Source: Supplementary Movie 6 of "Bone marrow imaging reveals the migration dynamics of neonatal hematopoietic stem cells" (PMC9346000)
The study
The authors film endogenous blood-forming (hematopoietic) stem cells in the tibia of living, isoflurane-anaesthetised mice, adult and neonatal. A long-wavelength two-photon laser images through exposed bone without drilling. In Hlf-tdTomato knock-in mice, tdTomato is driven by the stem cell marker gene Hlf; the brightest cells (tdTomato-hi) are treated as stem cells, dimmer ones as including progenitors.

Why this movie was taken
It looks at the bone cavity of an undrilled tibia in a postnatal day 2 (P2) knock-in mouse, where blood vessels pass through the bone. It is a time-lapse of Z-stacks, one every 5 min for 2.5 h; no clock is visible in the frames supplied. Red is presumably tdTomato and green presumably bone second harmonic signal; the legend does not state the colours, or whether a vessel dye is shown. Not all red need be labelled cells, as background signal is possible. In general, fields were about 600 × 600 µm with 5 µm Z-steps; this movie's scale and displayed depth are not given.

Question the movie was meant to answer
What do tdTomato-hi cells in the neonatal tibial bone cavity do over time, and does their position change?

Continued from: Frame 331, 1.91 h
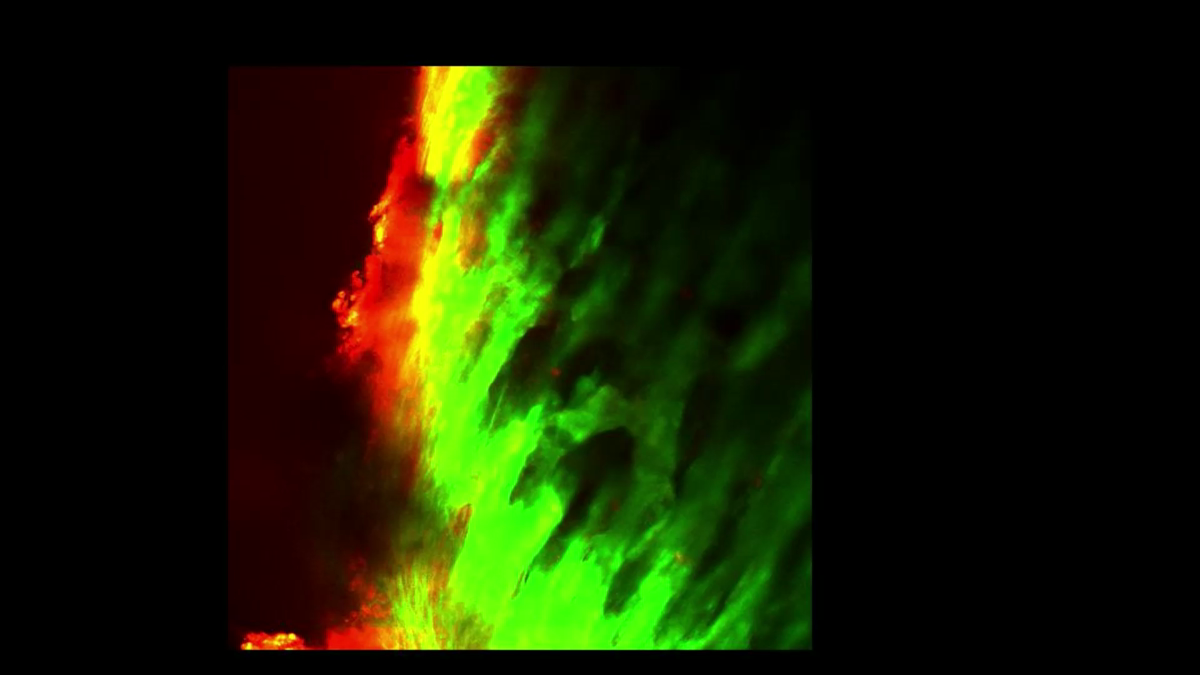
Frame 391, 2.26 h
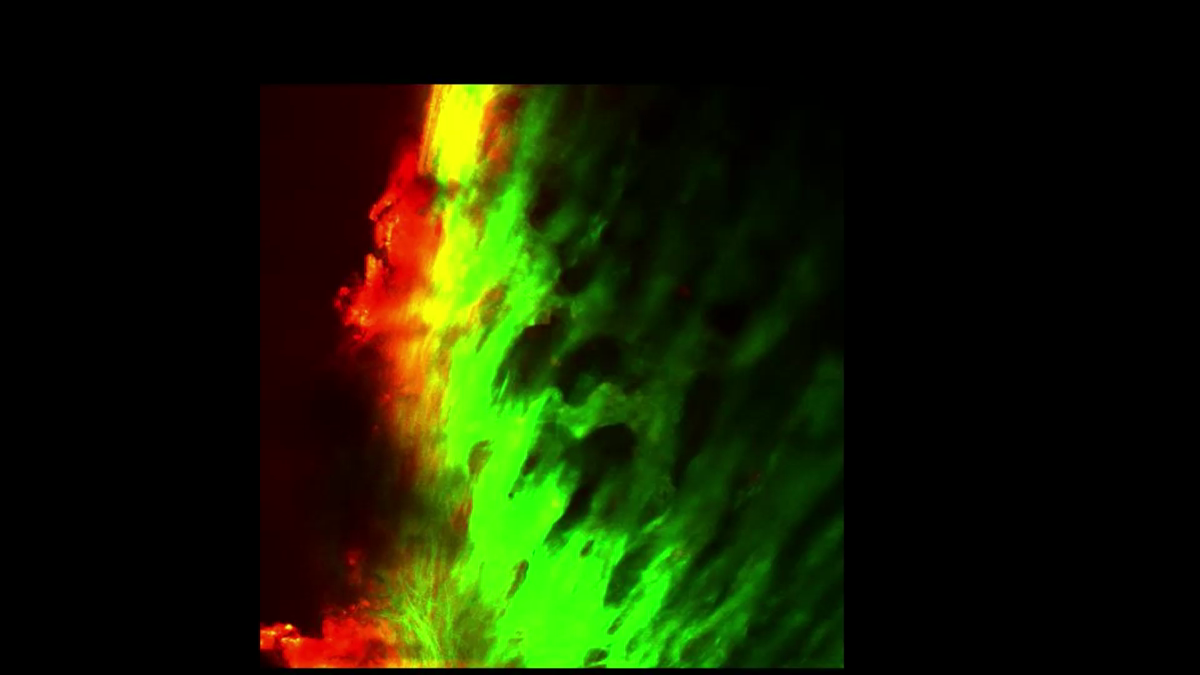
The tdTomato-hi cell, if it is one cell, appears to slip from the thin partition to the first cavity's side and then return. A faint spot lies just inside the first cavity's edge at 1.97 and 2.03 h, about a cell width from the 1.91 h position. By 2.09 h a spot overlies the partition, and at 2.15–2.20 h a brighter body protrudes into the neighbouring cavity with a dimmer part still on the partition. The bone pattern and the deep spot stay almost unchanged from 1.91 to 2.09 h, so refocusing of the whole tissue explains this poorly; the cell probably crept to and fro and shifted in depth. Straddling the wall would suit amoeboid crawling through a gap, but two adjacent cells are possible.

By 2.26 h only a dim spot remains on the partition. Cavities round up and new pockets open in the dense matrix, probably spaces revealed at another depth.

Another tdTomato spot, much deeper in the bone, shows only at 2.03 h; a passing labelled cell is possible. The faint spot near the lower matrix stays put, suggesting a stationary object; the one in the lower cavity is lost.

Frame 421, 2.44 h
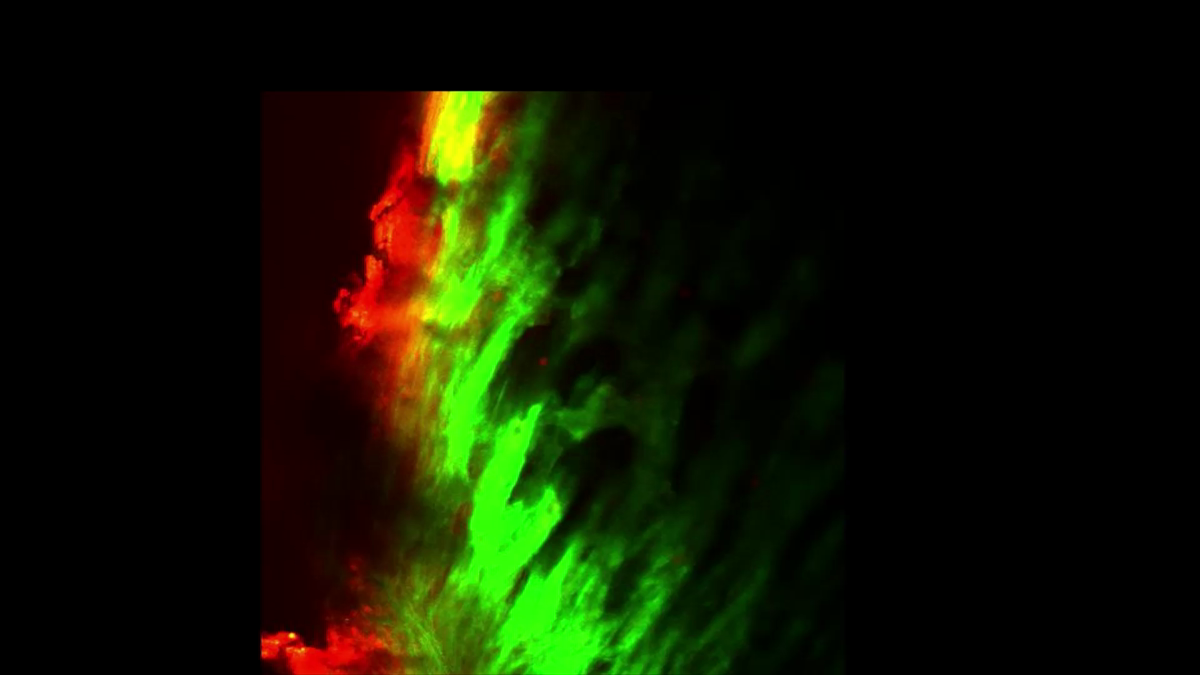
The tdTomato-hi cell probably leaves the thin partition in one quick step and then stalls in the open neighbouring cavity. It was last a dim spot on the partition at 2.26 h. By 2.32 h a compact, brighter cell lies about two cell widths away inside the cavity, with nothing evident at the old site. It holds almost still through 2.44 h, while the deep tdTomato spot keeps its place. A short dash followed by arrest fits the stop-and-go crawling seen earlier, perhaps detachment from the wall and re-adhesion to unseen endothelium or stroma. Staying put in a cavity that may carry blood argues against free flow.

The step coincides with slight resampling of the tissue, so a second cell coming into focus remains possible. After 2.32 h the dense matrix seems to split, but its pattern and the cavity outlines persist while signal falls across the matrix and the margin. Signal loss is thus exposing texture that was too bright to show before; bone is not being resorbed, and no large depth change is needed.

The faint spot by the lower matrix remains visible in place, so tissue drift cannot explain the step.

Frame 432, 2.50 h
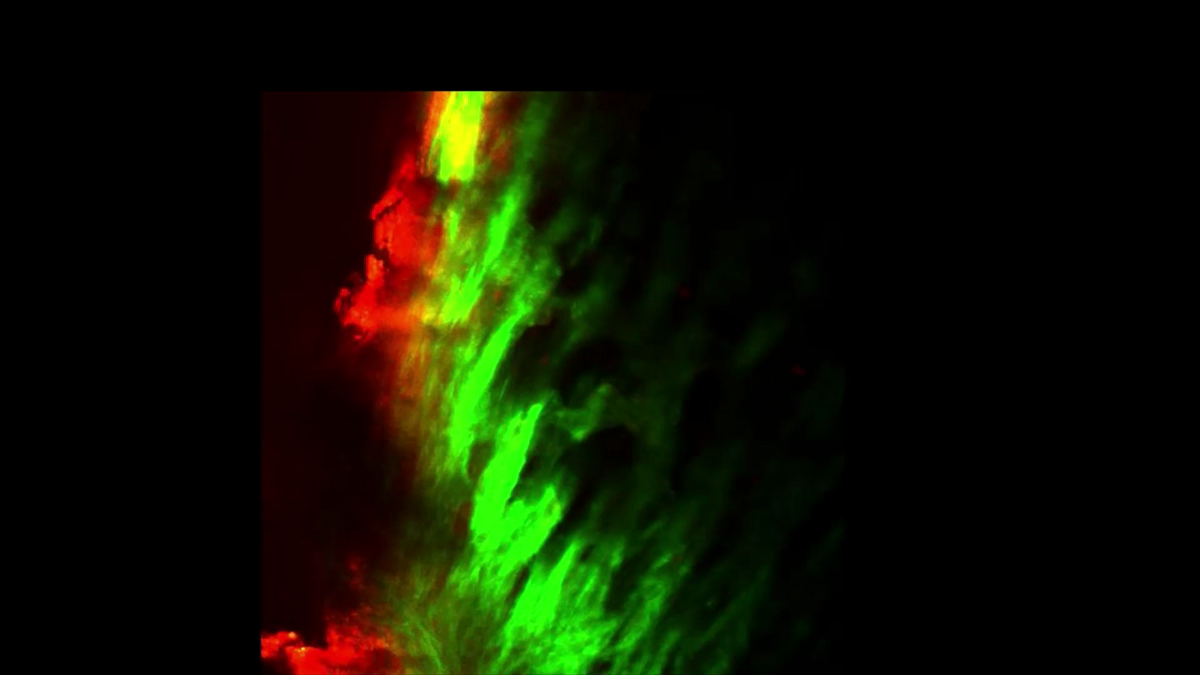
The tdTomato-hi cell remains arrested in the neighbouring cavity but fades to a faint spot by 2.50 h, with almost no sideways movement. The cavities and matrix keep nearly the same pattern, and the deep tdTomato spot stays in place and no dimmer, which argues against general bleaching and against a large change of imaged depth. The cell has therefore probably shifted in depth, although a small refocusing could contribute. Loss of Hlf expression would not clear tdTomato this quickly. The apparent thinning of the dense matrix continues its loss of signal and need not mean a change in the bone.

A small tdTomato spot appears much deeper in the bone, far from the cell's cavity. It may be another labelled cell exposed by a depth change or newly arrived; one view cannot show migration. The faint spot by the lower matrix is lost.

Overall, the movie supports stop-and-go movement by at least one tdTomato-hi cell, fastest around 1.0–1.2 h, while another labelled object stays put. Adhesive crawling fits best, but the gaps leave the later cell's identity, its vessel and its guidance cue unresolved.

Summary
The newborn tibia is porous: collagen-rich matrix, presumably shown by second harmonic signal, encloses soft-tissue cavities through which vessels and blood-forming cells could pass. No vessel wall or flow can be identified. A tdTomato-hi cell, probably a stem cell, appeared near one cavity at about 0.70 h and paused at its rim until 0.99 h. It then travelled one to two and a half cell widths per stack, crossed a thin partition to the neighbouring cavity's edge by 1.16 h, stepped back onto the partition by 1.22 h and returned to the neighbouring cavity by 1.28 h. There it slowed, and it was lost by 1.57 h. A similar cell, probably the same one, was seen in the neighbouring cavity from 1.74 h. It crept onto the partition, appeared faintly on the first cavity's side at about 2.0 h, came back, stepped into the neighbouring cavity at 2.32 h, stalled and faded by 2.50 h. Pausing and turning fit adhesive, actomyosin-driven crawling better than free flow, though adhesion and cytoskeleton were not imaged. Cavity outlines changed too fast for bone remodelling, so shifts in imaged depth explain much of the change at 1.28–1.91 and 2.26 h; after 2.32 h the bone pattern persisted and the whole image lost signal. Times are approximate because the title occupies the early labels, and one 5 min stack spans only about 3.5 min of label time.

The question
The movie answers the question partly. At least one tdTomato-hi cell changed position, alternating pauses with faster travel and reversing direction. The clearest evidence is 0.99–1.22 h, when the cell crossed the partition and turned back while the cavities and a dimmer deep spot kept their relative positions. If the field was 600 µm wide, its steps then were about 12–23 µm per 5 min. The 1.28 h view shows it back in the neighbouring cavity. The faint passage at 1.97–2.09 h happened while the bone pattern was almost unchanged, which favours real movement. Other later movement is less certain: the cell was absent at 1.69 h, and depth changes affect the views at 1.74, 1.91, 2.26 and 2.32 h. "Rapid migration" therefore fits one brief phase of one cell. Its vessel, its stem cell function and the typical behaviour of such cells remain unresolved.

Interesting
1. The cell paused at the cavity rim and returned to the same partition repeatedly. Edges may offer adhesion or local cues, such as CXCL12. Confidence is moderate for the pausing and low for the cause. Labelling endothelium and CXCL12-producing cells, then blocking CXCR4 or VLA-4, would test it.

2. The cell's signal split across the partition at 1.10 h, was two-lobed at 1.22 h, and again had two parts astride it at 2.15–2.20 h. It may have squeezed through a channel linking the cavities, but two cells, division or motion during the Z-stack could look alike. Confidence is low. Faster, finer stacks with membrane and nuclear labels would separate these.

3. The dimmer deep spot stayed in place while the tdTomato-hi cell moved, and most tdTomato spots in the same study's neonatal marrow time-lapse (Supplementary Movie 5) also kept their places. Motility may differ with Hlf level, cell identity or niche. In transplanted mice, stem cells in skull marrow were rounder and less motile than progenitors (PMC4649139), so speed alone does not mark a stem cell. Confidence is fairly high that the spot was stationary, but low that it is a progenitor. Tracking many cells across tdTomato levels with stem cell markers and depth correction would test this.

